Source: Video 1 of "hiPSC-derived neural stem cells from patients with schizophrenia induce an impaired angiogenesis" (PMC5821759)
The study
The authors derive neural stem cells from human induced pluripotent stem cells of three people with schizophrenia-spectrum diagnoses and three control subjects. They compare the cells' basic properties and migration, the factors they secrete, and what their conditioned medium does to blood-vessel formation.

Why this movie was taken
It is part of the basic description of the cell lines, as an example of the neurosphere migration assay. Neural stem cells were grown as neurospheres under rotation in medium with N2 and B27, then seeded on poly-ornithine/laminin in 96-well plates. The supplement describes this video as a representative control neurosphere; the journal's online caption says patient-derived, so the group is not fully certain. Single panel, grey-scale transmitted light, no fluorescent marker, no printed clock or scale bar. Images were taken on an Operetta system every 30 min for 48 h, from 24 to 72 h after plating (96 frames). The authors measured neurosphere area and axonal migration area.

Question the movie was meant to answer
How do axons and cells from a plated neurosphere behave over two days, and how much of the surrounding area do they come to occupy?

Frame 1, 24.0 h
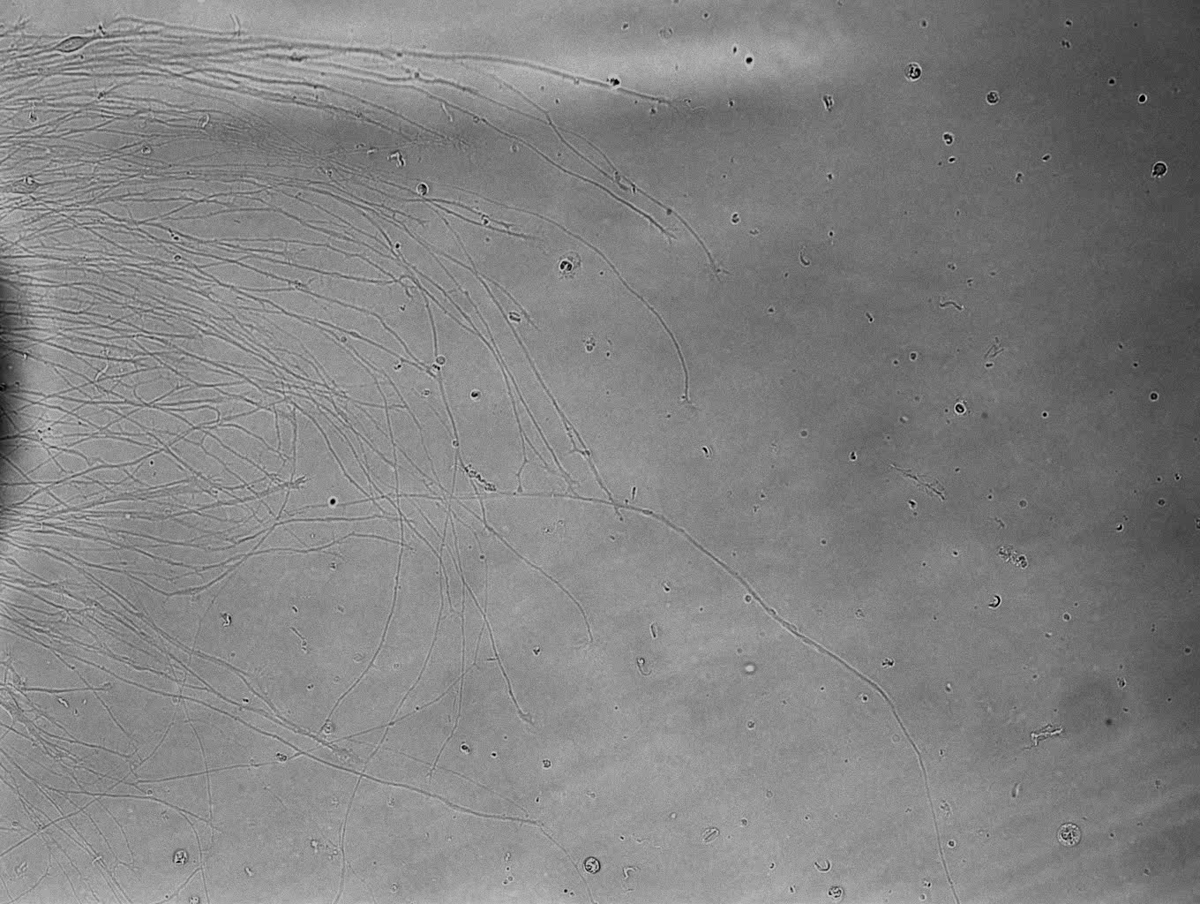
The neurosphere, a ball of neural stem cells and their neuronal progeny, has attached to laminin and is already sending out long processes; its dense edge lies just inside the field. Normally, integrins in the growth cone grip laminin while actin pushes the leading edge forward and microtubules extend behind to build the shaft. Newborn neurons can then leave the sphere, often moving along such processes, by extending a leading process and pulling the nucleus after it. The assay asks how far these two kinds of outgrowth, axons and cell bodies, spread over two days.

At 24 h axon outgrowth is well ahead of cell migration. Dozens of thin, probably axonal processes fan out, some gathered into loose bundles and several ending in small splayed growth cones, and one pioneer has crossed much of the bare substrate. Almost no cell bodies have left; the clearest is a spindle-shaped cell lying along the outermost bundle, which suggests a migrating neuron. Without a marker, some processes could be glial-like. Many fibres bend the same way, clockwise as they advance. Cultured hippocampal growth cones have a similar rightward bias, attributed to rotating filopodia, though flow or the well's geometry could also contribute here.

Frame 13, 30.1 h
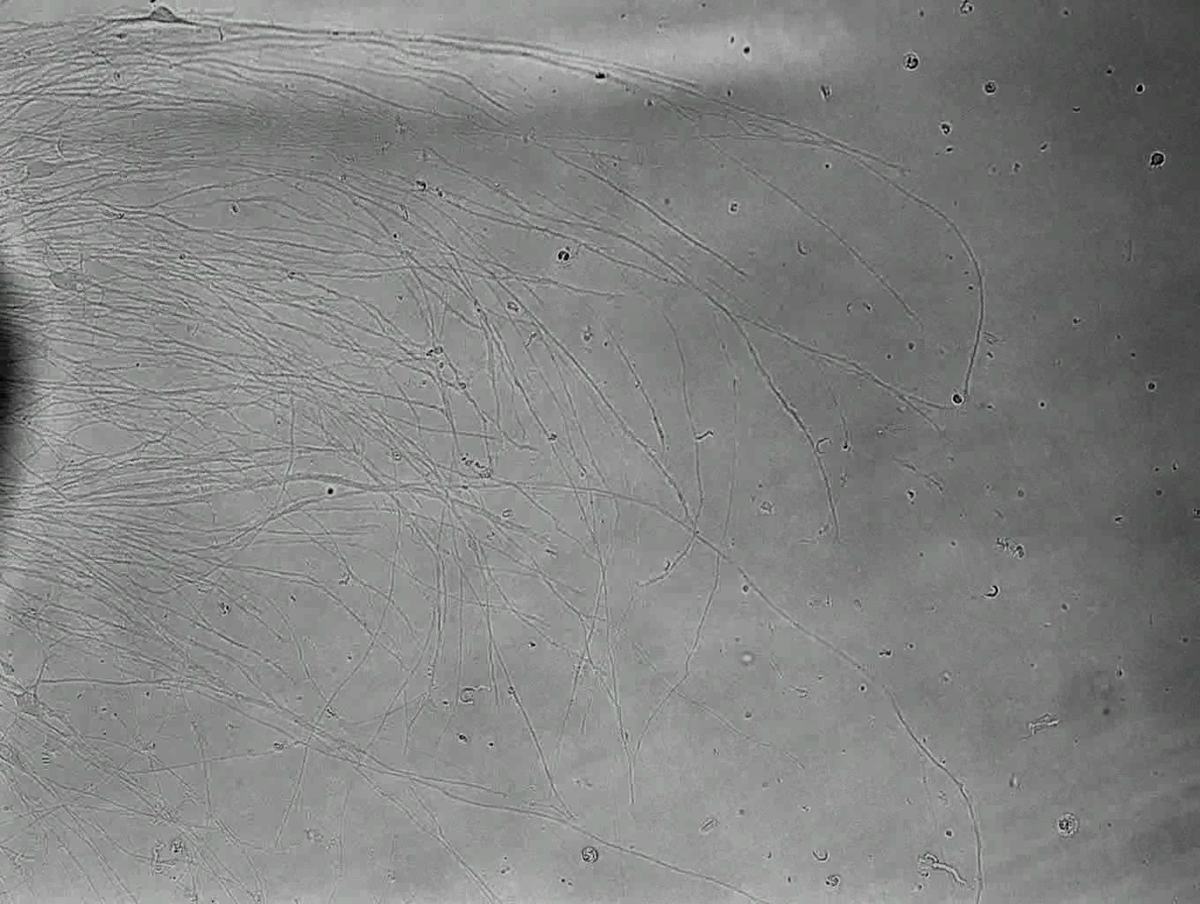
Axon extension still leads, and the halo is both spreading and filling in. The front of the upper fan advanced by nearly a fifth of the field's width in six hours, its quickest tips covering about a tenth per hour, while later axons thickened the network behind it. This fits many growth cones still adding length on laminin. A growth cone that had followed the long pioneer leaves it at about 24.5 h and takes its own course toward the field's edge. Another, near the sphere, reached the pioneer by about 26 h, and several fibres now run along that path, suggesting that adhesion between axons guides followers into bundles.

Cell migration is beginning, but slowly. The spindle-shaped cell on the outer bundle moved outward about a third as far as the leading axons and became more triangular, so it may be gripping the substrate or changing direction. From about 26 h new cell bodies emerge. One beside the sphere leads with a tapered process, gains about a twenty-fifth of the field's width within an hour, then pauses; another spreads just below the sphere on short processes.

Newly extended axons repeat the clockwise bend, one curling almost perpendicular to its original course, whereas the lowest bundle stays much straighter, so the bias is not uniform.

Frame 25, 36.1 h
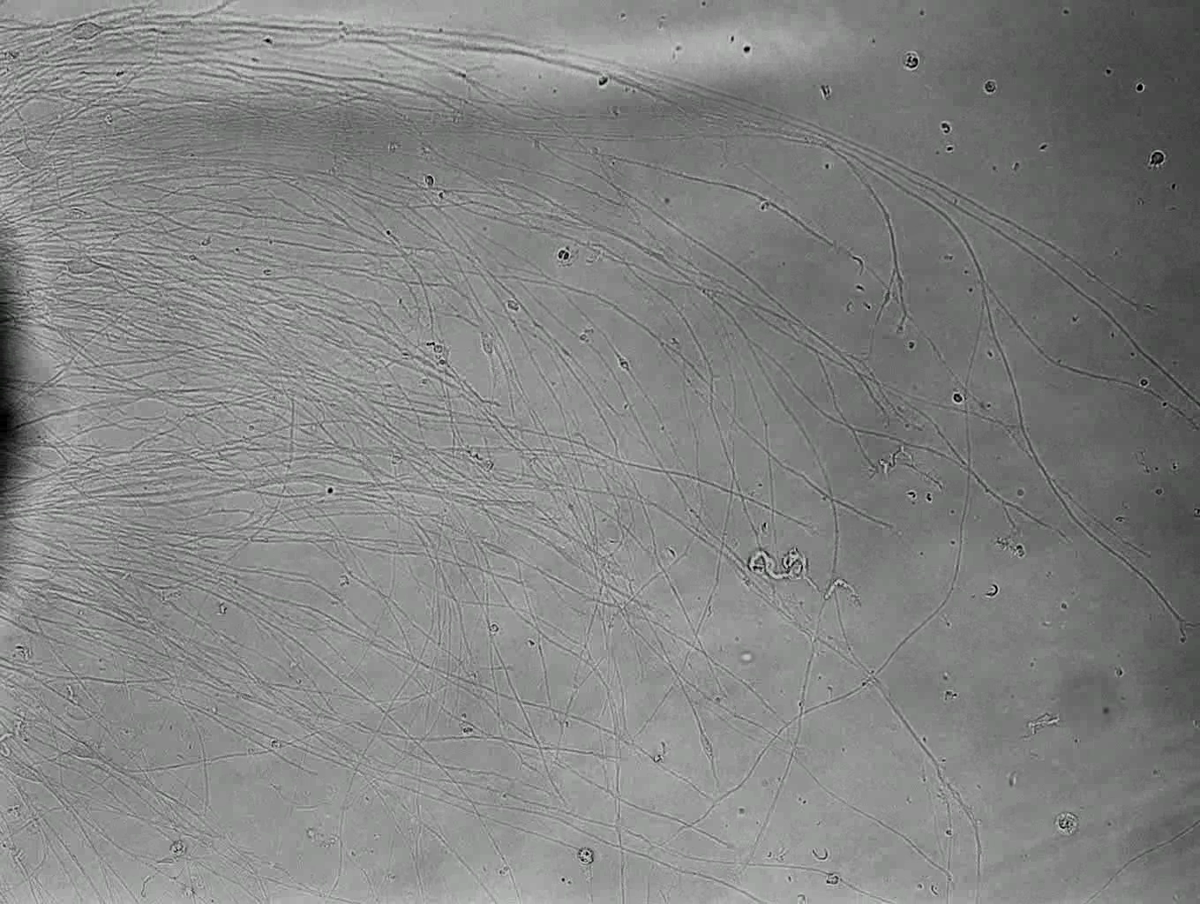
Axons keep spreading at the pace already set while a few cells crawl far more slowly, so the two kinds of outgrowth drift further apart. The quickest growth cones still cover roughly a tenth of the field's width per hour. Some follow the outer bundle, then leave it on separate paths, which suggests that axon-axon adhesion guides them but does not hold them against the pull of laminin. The bundle's former leader kept bending clockwise, turned back inward and crossed the long pioneer by about 33 h without joining it. Later fibres took straighter courses, and one left the field. The turning bias therefore persists, but its strength varies between axons, making uniform flow less likely to be the sole cause.

Cells behave individually. The one below the sphere moves onto an axon bundle and follows it outward, becoming spindle-shaped with a tapered process ahead; it gains about a seventeenth of the field's width in six hours, roughly a tenth of the leading axons' speed. Its leading process probably grips the axons or laminin while the nucleus is drawn after it. The spindle-shaped cell on the outer bundle instead reversed, sliding back toward the sphere mainly between 31 and 33 h, slim while moving and rounder afterwards. Tension in its trailing process or weakened forward adhesion could explain this. The cell beside the sphere barely moved, while axons thickened the halo around it.

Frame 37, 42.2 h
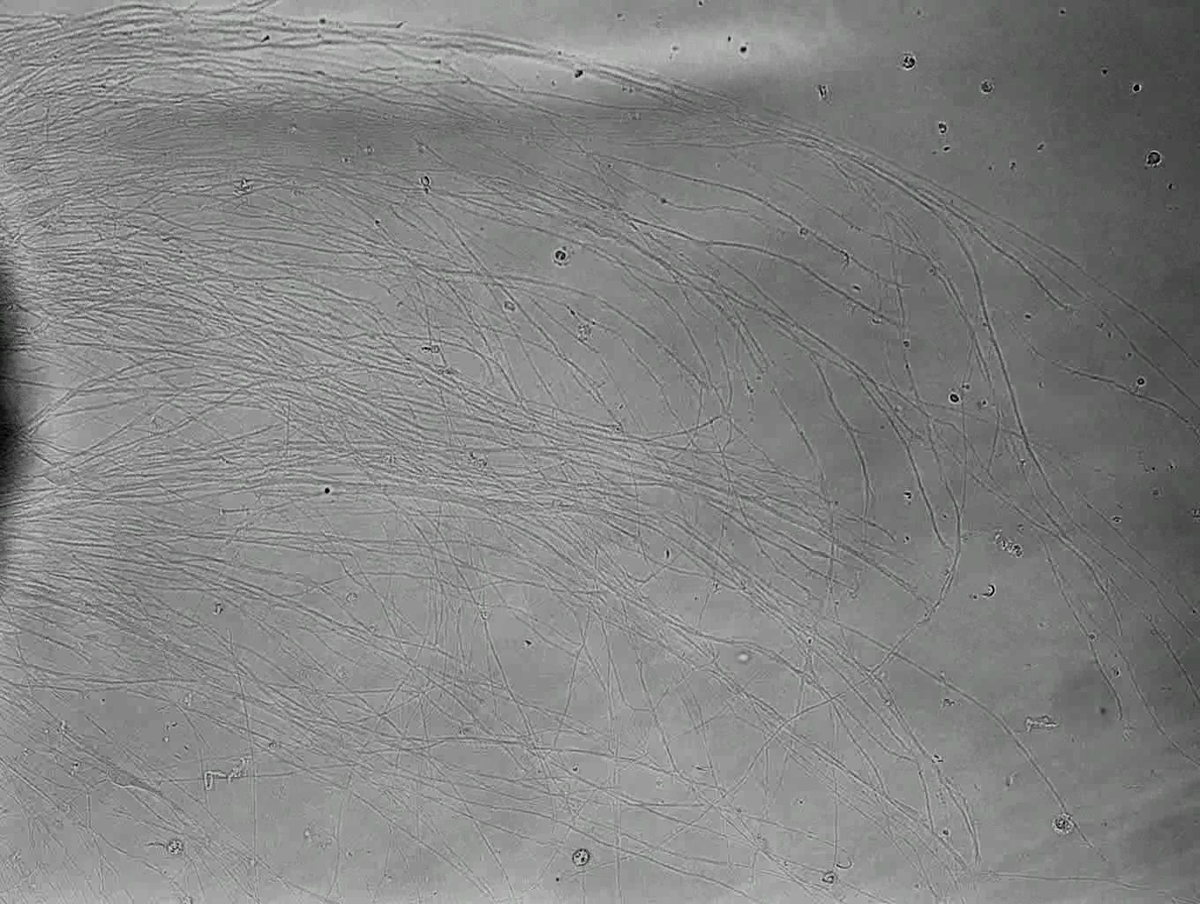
Axon outgrowth shifts from pioneering toward filling in and bundling, as later axons thicken routes already laid down. One leading axon left the field within about an hour. Its path is now a heavier tract, while new fibres sweep through the middle of the halo in nearly parallel clockwise arcs, some reaching the old inward-turning axon by 41 h. Shared turning could produce these arcs, but followers probably also use earlier axons as tracks. One exception is a straight axon that enters from beyond the lower edge at about 41 h and heads across the fibres.

Near the sphere, strands draw together and leave clearer gaps between them. This fits zippering, in which adhesion pulls neighbouring axons together against their tension, as described in mouse olfactory explants (PMC5478281); these frames do not measure either force.

Cell bodies still lag and can go either way. The spindle-shaped cell on the outer bundle keeps sliding back, a long process stretched outward behind it, until it leaves the field beside the sphere at about 40 h. The cell facing the sphere edges outward, becomes polygonal, pauses and fades among denser axons by 42 h. The cell lower down keeps following its axon bundle outward, tapered process first, by a further 4% of the field's width.

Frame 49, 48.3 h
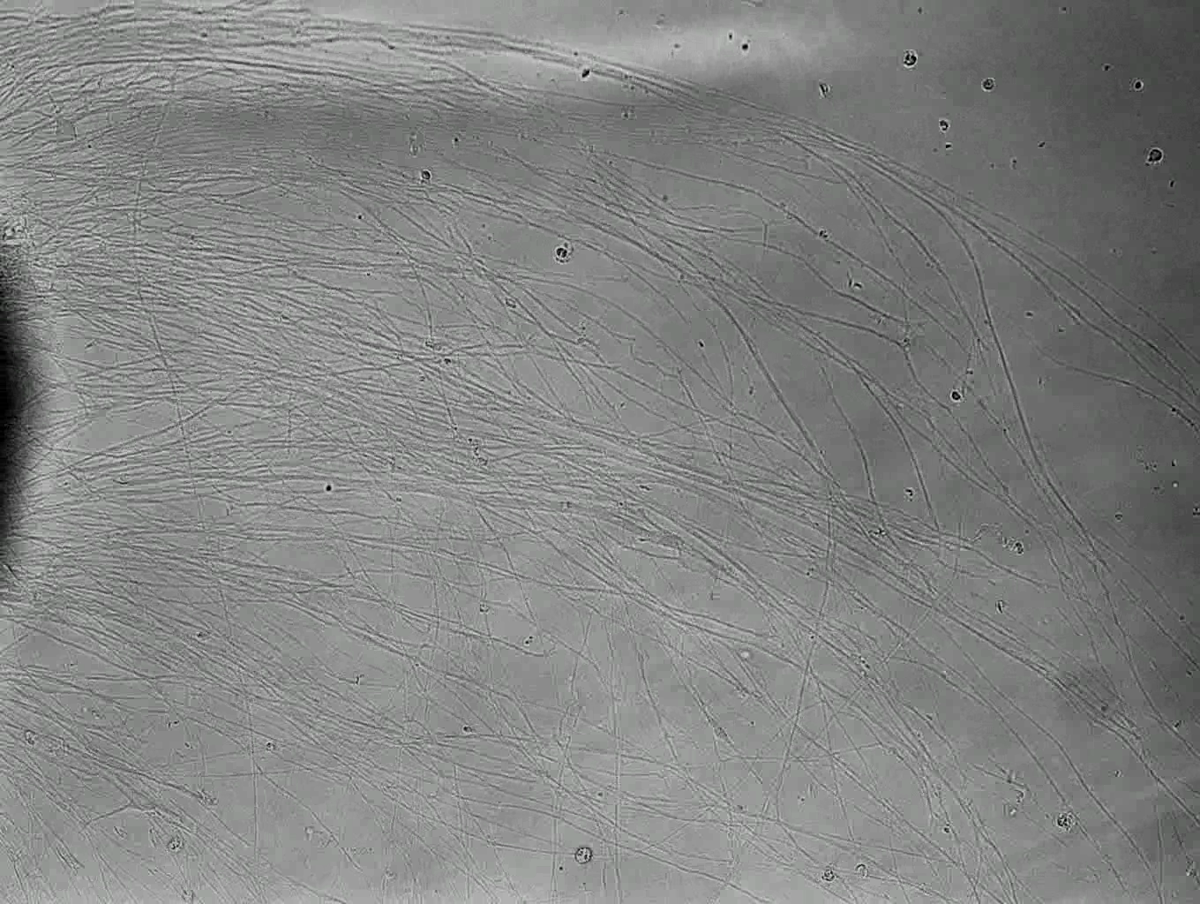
Axons keep filling in the halo while one grows across it. The thin, nearly straight process already coming up from below the sphere crosses dozens of radial axons, covering nearly a tenth of the field's width per hour, and by 46-47 h it has passed the sphere's face. It joins none of them. In mouse olfactory cultures, axons meeting at steep angles are likewise expected to cross, because no stable adherent segment can form (PMC5478281). Its origin lies outside the field, but an axon that kept turning clockwise would eventually head this way. Its course against the general sweep further weakens uniform flow as the sole cause.

The middle fan has also advanced toward the outer tract, with several tips now splayed near it. The lower halo is denser, so followers continue to add area behind the pioneers.

Migration remains limited. The cell lower down changes from a spindle to a triangle at about 44 h, is faint around 46 h, then reappears in a similar shape only about 3% of the field's width further out, so it has slowed. Rounded, probably cellular profiles appear at the sphere's flanks from about 46 h, but none has clearly travelled outward.

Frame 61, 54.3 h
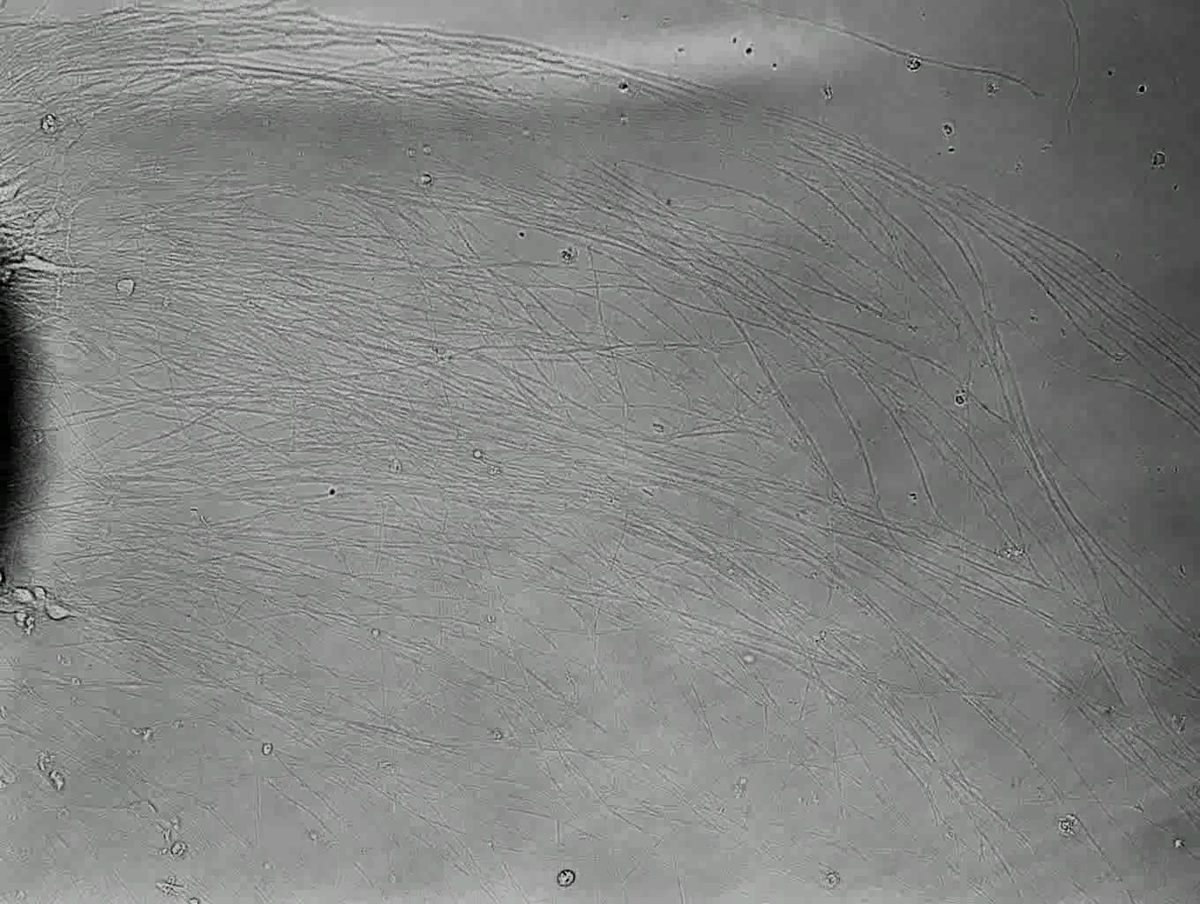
More cells now leave the sphere, joining the few that crept out earlier, long after axons had crossed the field. From 49-50 h the upper flank releases rounded and angular cells. One rounded cell separates at about 50 h, lengthens along the axons and gains about a twentieth of the field's width by 54 h, so it is probably crawling; another has by then stretched a tapered process outward, parallel to the axons. The lower flank follows from about 53 h with a small cluster. Such shapes suggest actin-driven leading processes gripping laminin or axons, though progenitors, neurons and glia cannot be told apart. The earlier migrant below the sphere halts at about 51 h and then draws slightly back along its trailing process.

Axons still explore, and can withdraw. A new pioneer crosses bare substrate from 49 h until 53.3 h, when the growth cone of an axon entering from beyond the field touches its shaft. The pioneer then retracts by nearly a tenth of the field's width within an hour, while the other axon grows on. Contact with particular neurites can collapse growth cones in culture (PMC3705140), but one event could also be mechanical or coincidental. The outer tract separates into more parallel strands, and the crossing axon is untraceable after about 51 h. The lower halo looks sparser, but changing focus makes axon loss uncertain.

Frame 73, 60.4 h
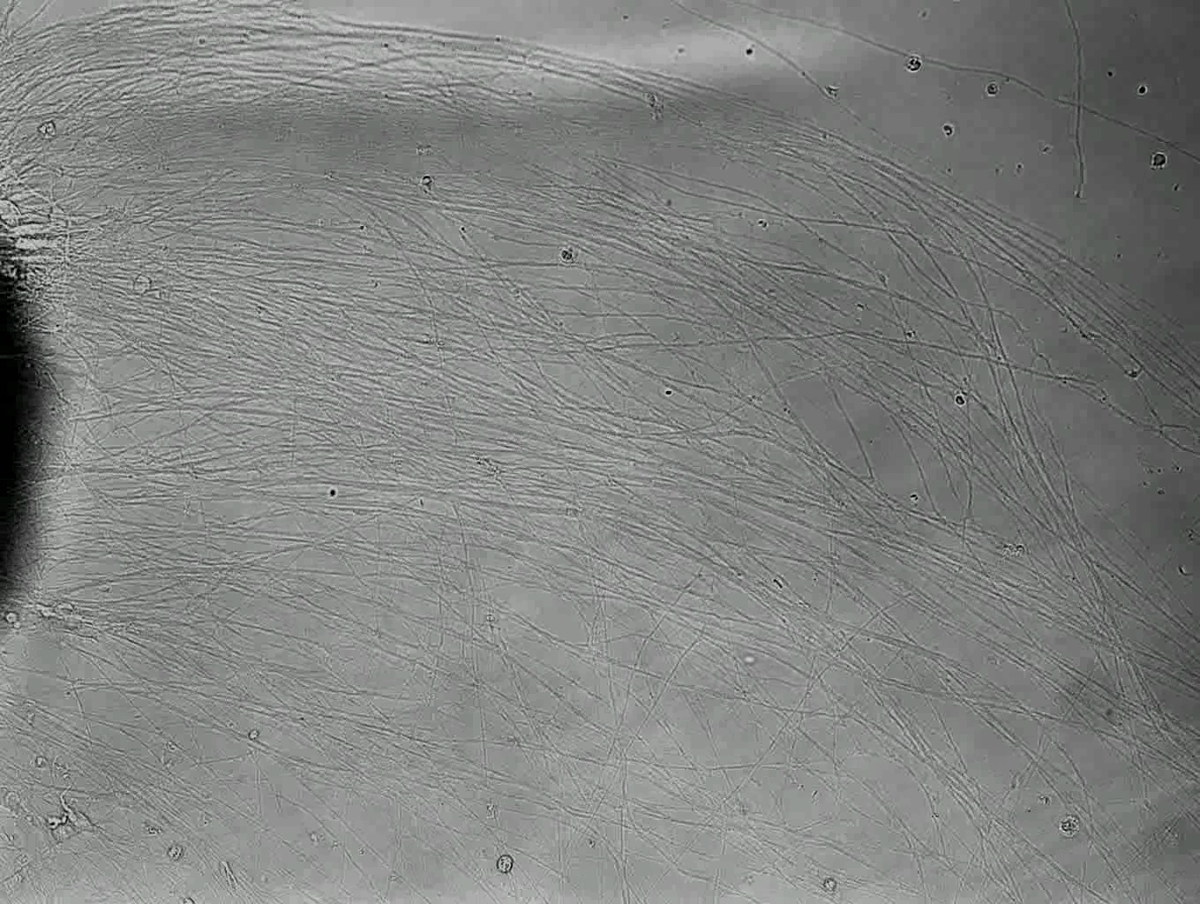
Axons change most in this interval, while cells near the sphere probe more than they travel. The cell at the upper flank shortens its tapered process by 55-56 h and merges into a fibrous fringe, the lower cluster stretches but gains little ground, and the rounded cell further out slows to a creep. Below the sphere the earlier migrant slips further back and cannot be followed after about 58 h; new spindle-shaped cells appear near the sphere's side of that area from 58-59 h. Leading processes are probably probing without enough traction to pull the nucleus along; axons covering the laminin might also limit grip.

The withdrawn pioneer restarts after about 56 h, meets the other axon's shaft again, crosses it at about 57.5 h and reaches the field's edge by 59 h. Its growth cone had therefore recovered, as can happen after collapse and retraction (PMC3705140), and contact with that axon did not always stop it. The other axon, having almost reached the outer tract by 55-56 h, halts and pulls back a little. Meanwhile a nearly straight axon pushes through the middle fan toward the outer tract at roughly a twentieth of the field's width per hour.

The lower halo now shows many fibres, including steeply crossing ones, so its earlier sparseness was probably largely focus. Crossing and bundling continue side by side.

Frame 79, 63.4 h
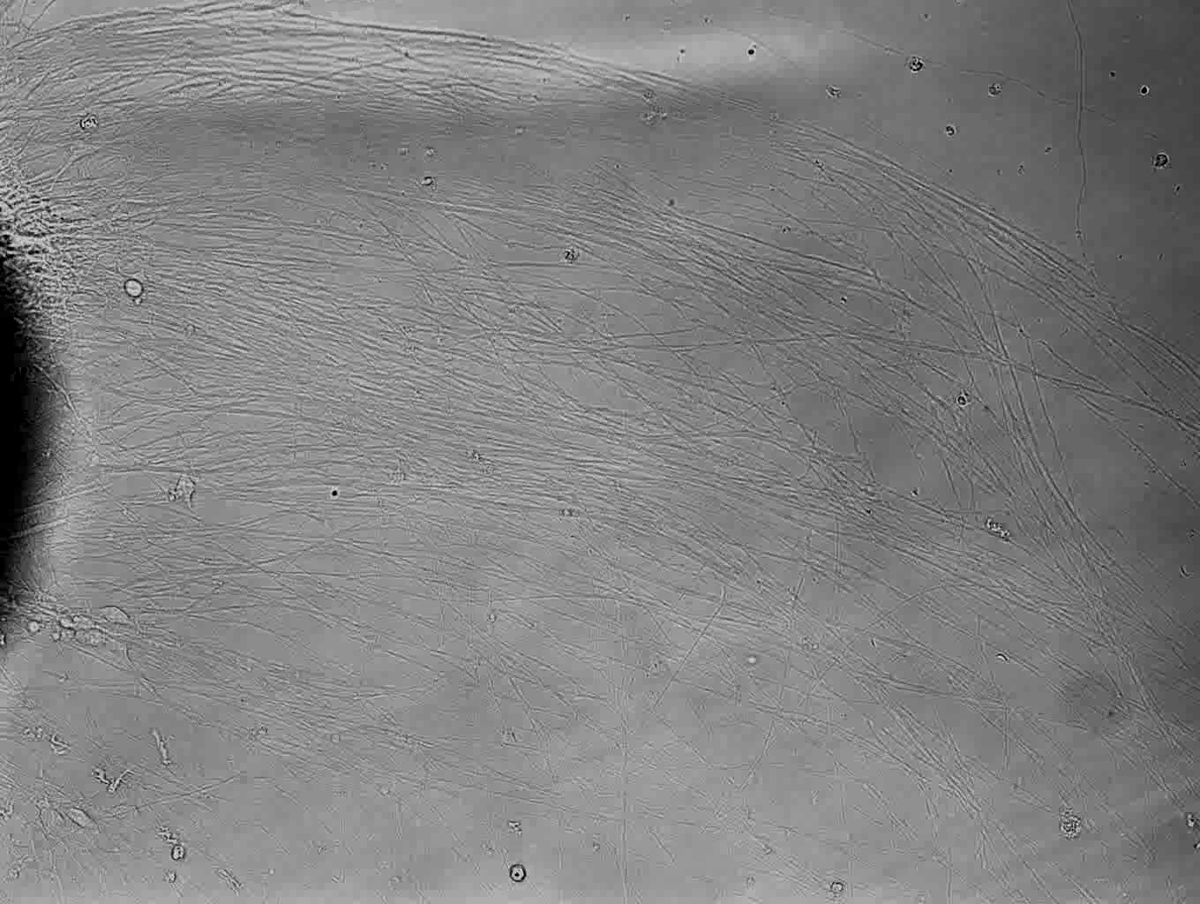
Cell bodies, more than axons, make the change here, but they still show little net outward migration. A cell among the axons facing the sphere is faint from about 61 h. By 62.9 h it is a diamond with pointed ends lying across the fibres, and half an hour later it is compact and many-pointed, slightly nearer the sphere. It is probably extending and withdrawing actin-driven processes, testing several axons without committing to one direction.

The small cell at the upper flank moved outward by only about a thirtieth of the field's width, while the rounder one below it stayed put. The lower cluster now extends further out, with rounded and elongated cells, and several angular or elongated profiles occupy the area below the sphere. A focus change near 62.9 h sharpened cells and faded axons, so their sudden emergence may overstate new migration, and the thinner halo is not evidence of retraction.

The axon descending over bare substrate regains the length it had lost by about 61 h, then stops again just short of the outer tract.

